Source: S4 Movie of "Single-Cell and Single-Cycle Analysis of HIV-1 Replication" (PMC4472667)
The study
The authors use fluorescent reporter viruses, live microscopy, flow cytometry and blotting to time steps of a single HIV-1 replication cycle in cultured human T cells.

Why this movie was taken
It is the second example of an individual MT4 cell infected with HIV-1(MA-GFP/Nef:cherry), a single-cycle virus pseudotyped with VSV-G and lacking working reverse transcriptase, integrase and Env genes. GFP (green) is embedded in the Gag protein, near the end of its matrix domain, and reports expression from unspliced, Rev-dependent viral RNA. mCherry (red) replaces nef, is not fused to a viral protein, and reports expression from fully spliced viral RNA. Cells were stuck to a coated glass-bottom dish. Layout: GFP upper left, red channel upper right, DIC lower left, green and red overlay lower right. Images were taken every 2-5 min; the printed clock runs from about 13:50 (last digit unclear) to 36:46, apparently hours:minutes after infection. No scale bar.

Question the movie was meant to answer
When does each reporter become detectable in a single infected cell, and how does the brightness of each change over time?

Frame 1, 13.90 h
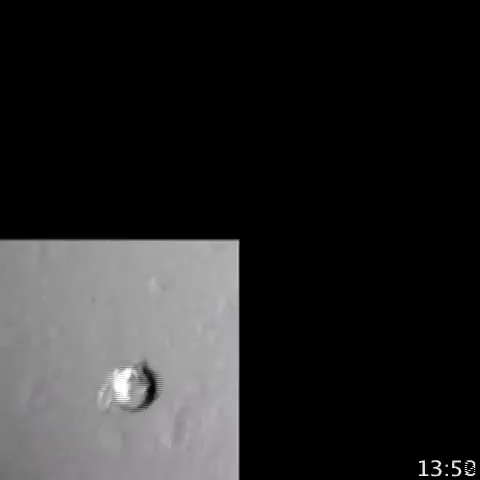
The system is a single MT4 T cell that has been given one round of HIV-1. VSV-G carries the virus in; reverse transcription and integration must then rely on enzymes brought in by the particle, presumably supplied by the producer cells because the viral genome encodes no working copies. Normally, the integrated provirus is transcribed by host RNA polymerase II, weakly until Tat builds up and boosts elongation. The first viral mRNAs to be exported are fully spliced, encoding Tat, Rev and Nef, so mCherry in the nef position reports this early class. Unspliced RNA is held in the nucleus until Rev carries it out through CRM1, so MA-GFP within Gag reports the late, Rev-dependent class. The movie asks when each reporter appears and how fast it climbs.

At about 13:50 the cell is a compact, rounded body with a small projection or attached fragment on one side, and its strong DIC relief suggests it is intact. Neither GFP nor mCherry is detectable. The cell is therefore before visible expression, but this cannot tell us whether the provirus is not yet integrated, silent, or already transcribing: low-level Tat and Rev carry no label, and new fluorescent proteins must mature and accumulate before they show.

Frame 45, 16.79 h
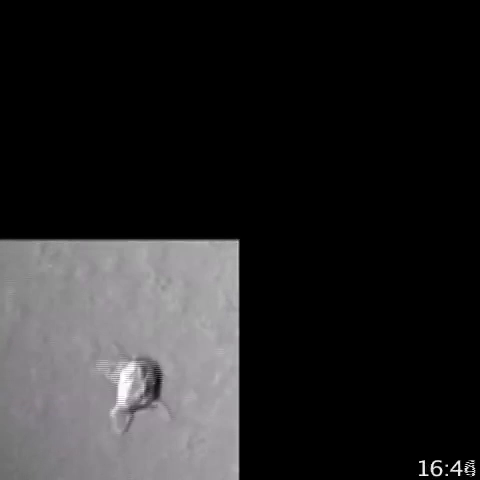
The T cell is alive and mechanically active, but it still shows neither viral reporter. Over roughly three hours it repeatedly puts out and withdraws thin sheets and finger-like processes on different sides of a rounded body that hardly moves. By about 16:40-16:50 it bears a broad flap and a finer process on one side and a faint sheet on the other. This turnover is probably actin-driven exploration of the coated dish by a cell that has not settled on one leading edge; the smooth, thin flaps and intact relief argue against the blebbing of a dying cell. The side projection noted at 13:50 was therefore more likely a protrusion than an attached fragment.

Because the cell is evidently viable, the dark mCherry and MA-GFP channels are unlikely to reflect cell death. Either viral expression has not started, or Tat-driven transcription has yet to yield enough mature fluorescent protein to detect. The protrusions themselves need no viral cause; uninfected T cells make them too.

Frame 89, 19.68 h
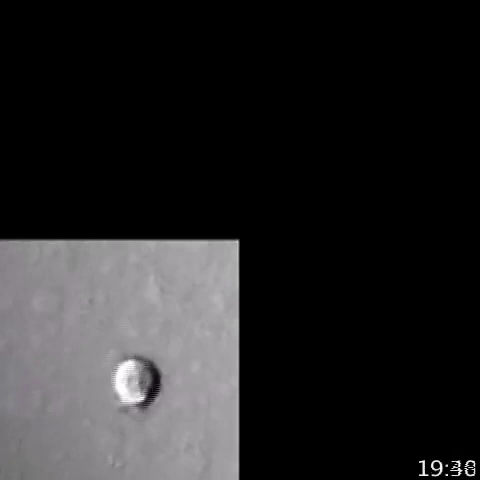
The T cell remains below visible viral expression: neither mCherry nor MA-GFP is detectable by about 19:40, almost six hours into the recording. The early and late RNA classes therefore still cannot be ordered in this cell.

Its surface keeps cycling, with only short pauses. The cell draws in its flaps by about 17:10, throws out a looped sheet at 17:20 and another on the opposite side at 17:28, and is round again by 17:36. It extends a faint sheet around 17:52, a hooked process around 18:00 and broad ruffles by 18:35, then narrows its activity to a single process near 19:11 before rounding up once more. Each quiet, round phase visible here lasts only some tens of minutes at most. Probably, bursts of actin-driven protrusion alternate with cortical contraction and weak adhesion to the dish. Mitotic rounding would be another explanation, but each rounding is followed by new protrusion and no division. That recovery, with the intact relief, also argues against death.

A live cell this late without signal fits a delay before integration, a provirus awaiting enough Tat, or product still below detection; these frames cannot separate them.

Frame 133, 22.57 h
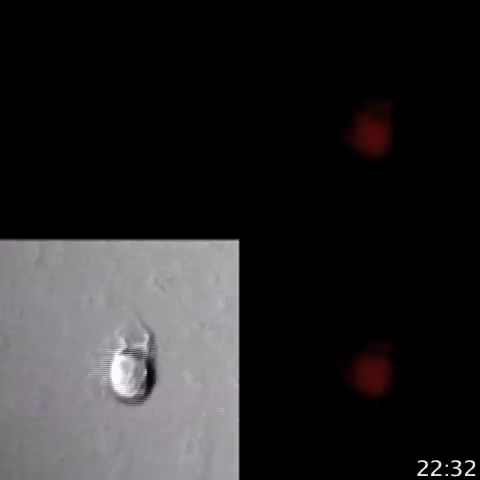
The infected T cell has entered the early phase of viral expression: mCherry, the reporter of fully spliced RNA, is barely detectable at 21:05, absent at 20:38, and climbs through 22:32. The provirus is therefore most likely integrated and transcribing. Translation must have begun before the first glow, because mCherry needs time to fold and mature. The climb fits Tat feedback, but a stable protein made at a constant rate would also accumulate, so the rise alone does not prove acceleration.

MA-GFP is still undetectable about 90 minutes after mCherry appeared. This is the order expected if Rev must build up before unspliced RNA leaves the nucleus, although weaker detection of GFP could add to the lag.

mCherry fills the cell body and extends faintly into the new flap, as expected for a soluble protein not anchored to a viral structure. The cell keeps cycling between rounding and protrusion much as before, so early expression has not visibly changed its motility.

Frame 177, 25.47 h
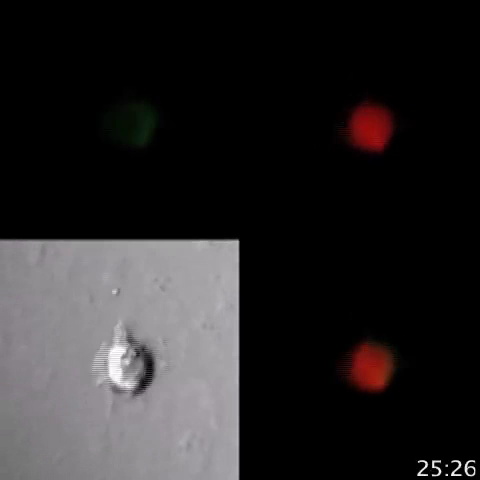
The T cell has moved into the late, Rev-dependent phase of expression. MA-GFP gives its first trace at about 23:51, two and three-quarter hours after mCherry appeared, and is dim but clear by 25:26. Unspliced RNA must therefore be reaching the cytoplasm and being translated into Gag, most simply because Rev has accumulated enough to export it. Differences in detection sensitivity or maturation could still contribute to the lag.

mCherry climbs almost steadily to about 24:20, roughly doubling since 22:32, and then stops gaining in total signal. Its signal is well within the display range, so the pause is not display saturation. It begins about half an hour after MA-GFP becomes detectable, which is what would happen if Rev diverted RNA from full splicing; slower transcription or bleaching could look the same.

MA-GFP is uneven, with a darker interior and a stronger rim on one side, whereas mCherry fills the body. That fits Gag being kept out of the nucleus and perhaps beginning to gather at the plasma membrane, but the signal is too weak to show assembly. The cell keeps shifting thin processes around its rounded body, so it remains viable as Gag production begins.

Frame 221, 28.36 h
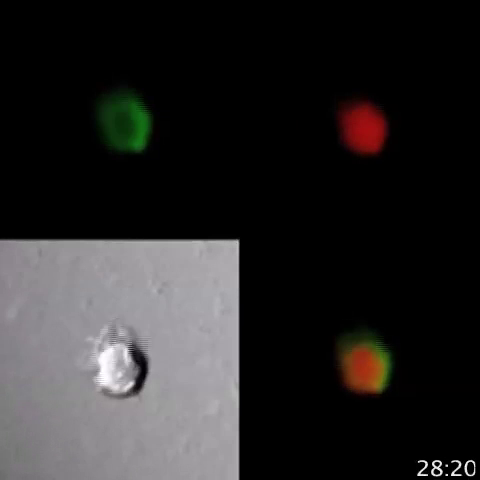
The T cell is now accumulating Gag steadily, while its early-class reporter first stands still and then starts to climb again. MA-GFP rises about four- to fivefold in total between 25:26 and 28:20. mCherry stays flat until about 27:00 and then gains roughly a fifth by 28:20. Rev probably exports much of the viral RNA before it is fully spliced during the flat phase, favouring Gag over new mCherry; dilution, bleaching or slower transcription could also hold mCherry flat. The renewed gain shows that mCherry production has not stopped. Both signals step up together around 27:40-28:00, so part of that step may come from the cell's shape or focus rather than new protein.

MA-GFP now clearly surrounds a darker centre that mCherry fills, as expected if Gag is kept out of the nucleus while small, soluble mCherry enters it. The rim on one side stays brighter even as sheets and loops come and go around the cell. This could be Gag gathering at the membrane, which polarised T cells do at the uropod (PMC2965768), or simply thicker cytoplasm beside an off-centre nucleus. No puncta are resolved, so assembly is not shown. Continued protrusion shows the cell tolerating this Gag load.

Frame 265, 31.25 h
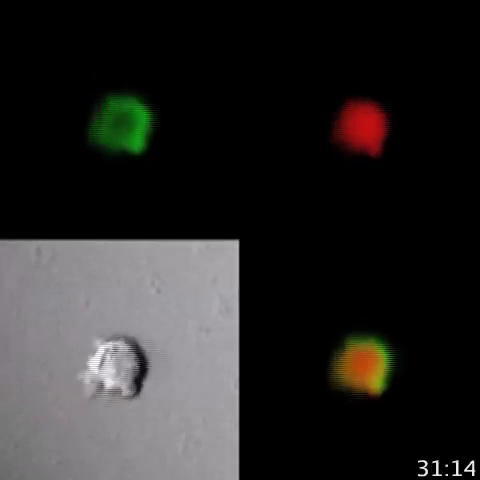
The T cell stays in the late phase, and both viral reporters keep building up. MA-GFP gains about 60% in total between 28:20 and 31:14, somewhat more slowly than in the previous three hours, and mCherry gains about 30%. The provirus is therefore still feeding both RNA classes, with the balance moving further toward Gag, as continued Rev-dependent export would give. The slower gain in Gag could mean synthesis is nearing balance with release or degradation, but widefield brightness also varies with cell shape and focus.

The cell polarises briefly: at 29:20 it is pear-shaped, tapering toward its protrusion, with MA-GFP strongest at the opposite end. That end sharpens into a small bright knob by 29:27-29:35 and keeps it as sheets move around the cell. At 30:43-30:54 a process grows out at the knob end itself, so this site is not always the rear. mCherry fills the knob too, and the MA-GFP to mCherry ratio there is no higher than in other nucleus-free cytoplasm. Pooled cytoplasm is therefore enough to explain the knob, though a uropod-like site is not excluded, and neither budding nor particle release is resolved. The darker centre persists, consistent with continued nuclear exclusion of Gag, and the cell remains motile.

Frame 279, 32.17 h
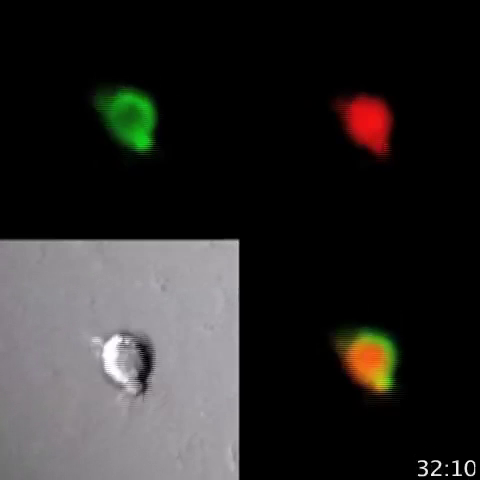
The T cell stays in the late phase, and its brightest Gag site now looks like a lasting pole rather than a passing bulge. MA-GFP remains strongest in the same knob through most of the hour, notably at 31:42-31:50, while thin processes appear on one side after another: away from the knob at 31:34, fine fingers to one side at 32:02, and a small tuft roughly opposite it at 32:10. The knob therefore does not simply follow protrusion. A uropod is possible, since Gag stably localises to the uropod of migrating T cells in other work (PMC2965768), but this cell does not migrate steadily. mCherry brightens the knob about as much as MA-GFP does, so pooled cytoplasm explains it as well. Budding is not resolved.

MA-GFP forms a clear ring around the mCherry-filled centre at 31:42, again fitting nuclear exclusion of Gag.

Both reporters gain nearly a fifth in total over the hour. Much of this comes as a joint step as the cell rounds up between 31:14 and 31:30, too fast for synthesis alone and so partly an effect of shape or focus. The gain is nevertheless kept when the cell spreads again at 32:02, so some further accumulation of both proteins is likely.

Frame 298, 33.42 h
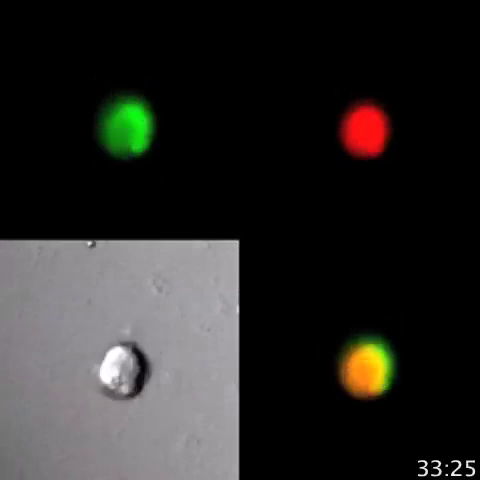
The T cell abruptly abandons its polarised shape and rounds up, drawing its Gag-rich knob back into the body. The knob persists through 33:01, while a branched process comes and goes on the far side of the cell. At 33:13, thin looping processes emerge beyond the knob itself, with MA-GFP brightest at their base. Twelve minutes later the cell is nearly smooth and round, and MA-GFP forms a broad crescent on the same side. No detached MA-GFP fragment is visible, so the knob was probably retracted by cortical contraction rather than shed.

My "lasting pole" reading was too strong: this site can protrude and be reabsorbed, which weakens a fixed uropod, although Gag's bias to that side survives.

The dark, Gag-poor centre is much less distinct at 33:25. Cytoplasm lying over the nucleus after rounding is the simplest explanation; nuclear envelope breakdown or early death is possible, but one frame cannot show either. Rounding concentrates both reporters into a brighter, more compact body. Beneath that effect both still rise over the interval, MA-GFP by about 18% and mCherry by at least 13%, now with its brightest parts off the top of the display scale. Expression has therefore not yet clearly stopped adding protein.

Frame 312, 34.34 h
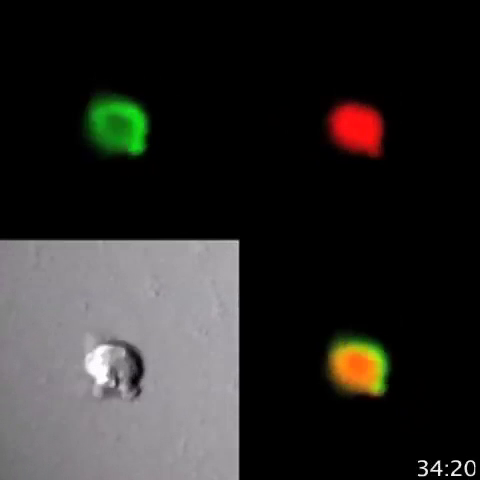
The T cell recovers from its rounding and starts protruding again, so that episode was a reversible contraction. A Gag-poor centre filled with mCherry is visible again by 33:33 and clear from 33:44 onward. The nucleus therefore still excludes Gag, which argues against the nuclear envelope breakdown or early death I left open.

The cell sends a short process out beyond the crescent side at 33:44, elongates by 33:52, then pushes out a broad lobe at 33:56-34:00 that becomes trailing fingers by 34:12 and is largely withdrawn by 34:20. Both MA-GFP and mCherry enter the lobe, so cytoplasm probably flows in with it.

Through most of these changes MA-GFP keeps a bright spot at one end of the crescent, and a small knob re-forms there at 34:20. Gag's bias thus outlasts the protrusion itself, leaving a uropod-like or membrane-associated site possible; budding remains unresolved. MA-GFP peaks look dimmer while the cell is spread, but its total does not fall and ends about 6% higher than at 33:25, so Gag is not being lost. mCherry gains about as much, although part of its signal is clipped.

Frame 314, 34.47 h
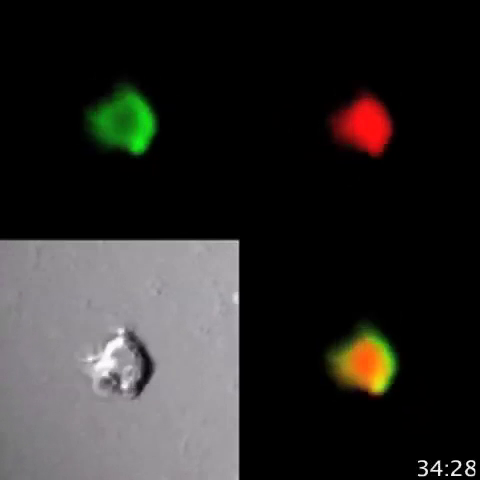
The T cell switches from a compact shape back to spreading, pushing its cytoplasm out on the side opposite the Gag-rich crescent. Within about eight minutes the round body becomes angular: it widens into a thin lobe with fine fingers, and a small peak forms at one end of the crescent. Actin-driven extension is the likely cause, as in earlier cycles. Both reporters are dim in the lobe, as expected of thin cytoplasm, while the mCherry-rich, Gag-poor centre narrows and lies nearer the crescent. The nucleus has probably been displaced or reshaped as the cell spreads.

MA-GFP stays brightest at the same end of the crescent, although the small knob there has broadened into the cell edge. Gag's bias therefore does not require a distinct knob, but mCherry also fills this corner, so thickness still contributes.

Rounded, ring-like relief near the base of the lobe could be folded ruffles, blebs or vacuoles; retained mCherry argues against membrane rupture. Overall expression shows no clear change.

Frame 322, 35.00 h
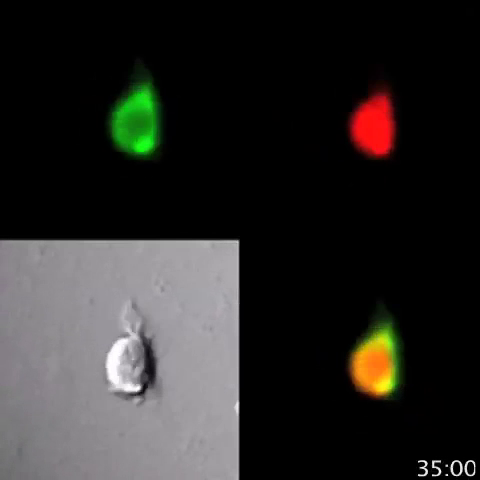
The T cell reverses its protrusive axis within about half an hour, while its Gag-rich site stays put. By 34:40 it has drawn in the previous lobe and sends a tapering process out from the Gag-rich end, with MA-GFP brightest in a knob at its base. Four minutes later the process is largely withdrawn and the body compact, and by 35:00 a thin, leaf-like sheet on a narrow stalk extends from the opposite end. Rapid actin assembly and cortical contraction probably drive these switches.

MA-GFP remains in one compact patch throughout, so Gag's polarity does not simply follow protrusion. At 35:00 the patch sits opposite the sheet, as in a uropod, but at 34:40 the same site protruded, so front and rear are not fixed. mCherry also fills this end; budding is unresolved.

The Gag-poor centre blurs on rounding and returns with elongation, supporting overlying cytoplasm as the cause. The ring-like relief has gone, favouring transient ruffles or blebs over lasting vacuoles. Overall expression shows no clear change.

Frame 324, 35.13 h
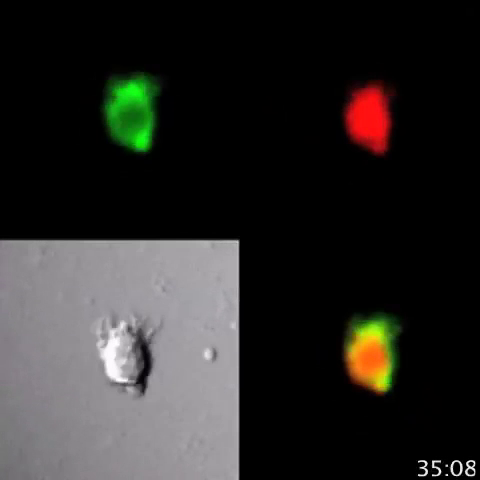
The T cell keeps the same protruding end but changes how it protrudes: within eight minutes a crown of short fingers and ruffles replaces the single leaf-like sheet. Actin is probably now driving many small extensions at once. Blebbing would also give the knobbly surface, but the thin, finger-like outlines and the confinement to one end favour ruffling, and retained mCherry argues against membrane rupture.

MA-GFP now brightens broadly at the base of this crown, while the older Gag-rich patch at the opposite end narrows into a small knob. Gag is thus concentrated at both ends, so my description of one compact patch no longer holds, although the original site persists. mCherry is weaker relative to MA-GFP beneath the crown. Nucleus-free cytoplasm there would explain this, and folded membrane carrying Gag might add to it; assembly is not resolved. The Gag-poor centre is sharper, consistent with a still-intact nucleus. Overall expression shows no clear change.

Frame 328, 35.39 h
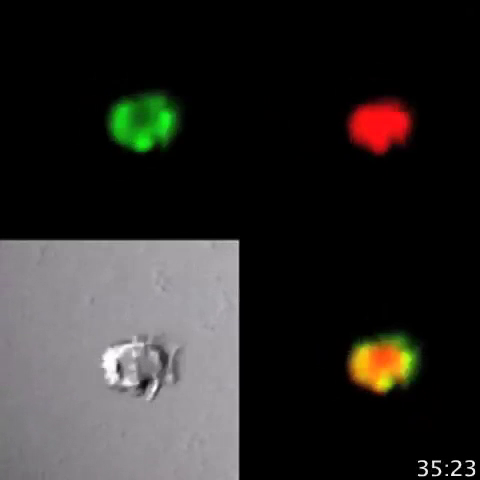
The T cell collapses its crown of fingers and turns its long axis by roughly a right angle. The crown first narrows to a tapering process by 35:15. Eight minutes later that end has been drawn in, and the body has widened sideways toward a curved sheet on its flank, with a separate finger near the old Gag-rich knob. Cortical contraction at one end and actin assembly at the flank probably drive the switch, possibly helped by local loss of adhesion.

MA-GFP fades from the crown's base as the crown retracts, so that second Gag-rich end was probably mostly pooled cytoplasm. The original knob persists, while new MA-GFP patches appear on both flanks of a Gag-poor, mCherry-filled centre now near the former crown side. The nucleus has probably shifted, displacing cytoplasm around it. Such rapid redistribution fits flow better than new Gag synthesis, though membrane folding may contribute. The cleft beside the knob is probably an indentation between protrusions; nothing suggests division. Overall expression shows no clear change.

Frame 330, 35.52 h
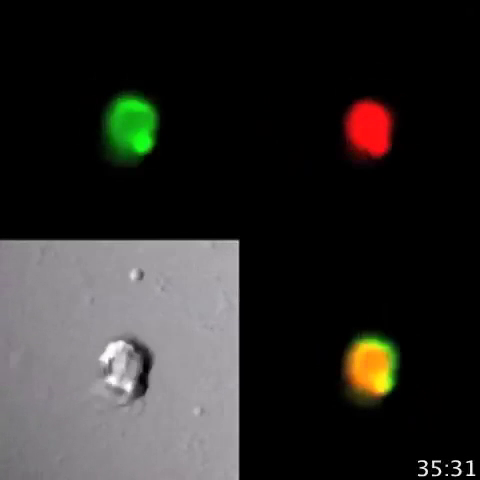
The T cell abandons its sideways spread and rounds up within about eight minutes, while a new thin sheet opens beside the Gag-rich knob. Cortical contraction probably withdraws the flank sheet and finger as actin assembly drives the new edge. Both reporters are faint in that sheet, as expected of thin cytoplasm. The cleft beside the knob has disappeared, supporting my reading of it as a gap between protrusions rather than division.

The flank patches of MA-GFP merge into a smoother rim, so they were probably cytoplasm pooled by cell shape. The knob instead becomes a compact, brighter patch. It is richer in MA-GFP relative to mCherry than the cell centre, but only as rich as the rest of the nucleus-free rim, and mCherry is clipped there. The contrast with the centre is therefore what nuclear exclusion alone would give, and it does not show Gag concentrating at this site; assembly is unresolved. The Gag-poor centre blurs again, as in earlier roundings.

Small bodies drifting near the cell carry no detectable reporter, and one was already nearby half an hour earlier, so they give no evidence of Gag-laden fragments being shed. Overall expression shows no clear change.

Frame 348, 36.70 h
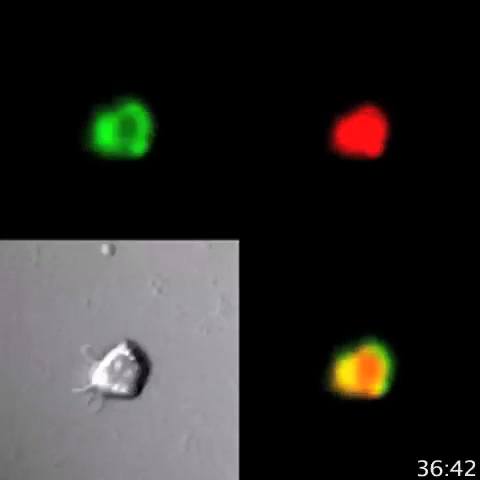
The T cell, still alive and in the late phase near the end of the recording, runs through more cycles of spreading and rounding. At 35:39 it elongates and puts fine processes and a thin, reporter-bearing sheet out from the Gag-rich end; by 35:55 it has pushed a broad, finger-bearing lobe the opposite way, and by 36:07 it has rounded up. A bulb carrying both reporters stands out at the Gag-rich end around 36:19-36:23 and is nearly reabsorbed by 36:42, when curled fingers extend from a flank. The bulb was therefore probably cytoplasm squeezed out by cortical contraction, not a shed Gag-filled fragment.

MA-GFP is now brightest at the base of the new fingers, while the old site is reduced to a small spot. This repeats the crown episode: cytoplasm displaced beside the nucleus explains the new patch best. The old spot persists in place, but its MA-GFP to mCherry ratio does not exceed that of other cytoplasm, so it is not shown to concentrate Gag, and assembly remains unresolved.

A sharp MA-GFP ring again surrounds the mCherry-filled centre, so the nucleus still excludes Gag almost 13 hours after MA-GFP appeared. MA-GFP gains little over this last hour, which fits a slowing or balanced Gag pool. mCherry also looks flat, but about a third of its area is clipped, so a further rise could be hidden.

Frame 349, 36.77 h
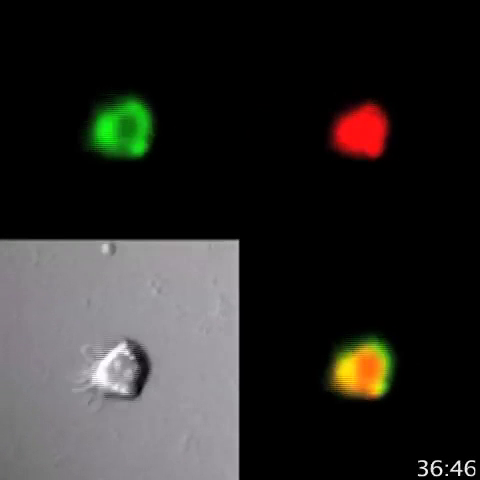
The T cell shows no clear change in these last four minutes, ending the recording alive, spread and still in late expression. Its flank fingers persist; the extra ones are probably an interlacing artefact that blends two moments, so they do not show a new burst of actin assembly. MA-GFP stays brightest at the base of the fingers and in the small spot at the old site, around a Gag-poor, mCherry-filled centre. The nucleus therefore still appears to exclude Gag.

For this cell, then, mCherry became detectable near 21:05 and MA-GFP at about 23:51, some two and three-quarter hours later. mCherry paused from about 24:20 to 27:00 while MA-GFP took off, and then both rose together until about 35 h. The order fits Rev accumulating before unspliced RNA is exported, although detection limits and maturation blur the exact lag, and the joint rise suggests that viral RNA output as a whole kept growing or that both proteins simply accumulated. The late flattening of MA-GFP could mean that synthesis is balanced by release or degradation, or has slowed; mCherry is too clipped to say. Neither particle assembly nor release was resolved, and almost 16 hours of visible viral expression has not visibly killed the cell.

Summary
An integrated HIV-1 provirus first yields fully spliced RNAs encoding Tat and Rev. Tat boosts transcription, and Rev then exports the unspliced RNA that encodes Gag. This MT4 cell showed neither reporter from 13:50 to 21:01. mCherry, from fully spliced RNA, was barely detectable at 21:05 and climbed to about 24:20. MA-GFP gave its first trace at about 23:51 and was dim at 25:26. mCherry then paused until about 27:00 while MA-GFP took off; afterwards both rose together to about 35 h. The order and the pause fit a Rev-dependent switch, though Rev itself was not seen.

Gag surrounded a darker, mCherry-filled centre, probably the nucleus, which appears to exclude Gag but admit soluble mCherry. Throughout, the cell alternated between rounding and putting out sheets and fingers, probably by cortical contraction and actin assembly. It was still intact and protruding at 36:46, almost 16 hours after mCherry appeared. Neither Gag assembly nor particle release was resolved.

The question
The movie answers the timing clearly. mCherry became detectable at 21:05 and MA-GFP at about 23:51, two and three-quarter hours later. Detection limits and maturation blur the true lag in synthesis.

It answers the brightness in outline. Total mCherry rose almost steadily for about three hours, held flat for about two and a half hours, then rose again to about 2.5 times that level by 35 h. That is a minimum, because its brightest parts clip the display increasingly from about 31:30. Total MA-GFP rose from 23:51 to about 35 h, four- to fivefold between 25:26 and 28:20 and a further 2.7-fold by 35:23, then gained little. The MA-GFP to mCherry ratio climbed steeply to about 30 h and then changed little, so late expression is a joint rise rather than a continuing shift to Gag. Joint steps near 27:50 and 31:20 show that shape or focus also affects brightness, so exact rates need raw images.

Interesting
First, MA-GFP was brightest at one end of the cell from about 29:30 through most later shape changes. It could be a uropod-like site, where Gag accumulates in other polarised T cells (PMC2965768). However, its MA-GFP to mCherry ratio was no higher than in other nucleus-free cytoplasm, so pooled cytoplasm is enough to explain it. Confidence is moderate for persistence, low for a specialised site. Uropod markers, confocal or TIRF imaging and a non-myristoylated Gag would test it.

Second, the cell did not divide in about 23 hours. If this virus retains Vpr, which arrests cells in G2 in other work (PMC7295576), that could explain it. Being on the dish does not itself prevent division: in a companion movie of the colour-swapped virus, a cell divided near 18:05, about two hours before its reporter became visible. A normal long cycle could still account for this cell. Confidence in a viral cause is low. A cell-cycle reporter, vpr-deleted virus and uninfected neighbours would test it.

Third, protrusion continued with no obvious change after expression began. Nef disturbs actin polymerisation and chemotaxis in other T cells (PMC2075162, PMC314466), so its replacement by mCherry may spare motility. Confidence is high that protrusion continued, low about the cause. Quantifying protrusion with and without Nef would test it.

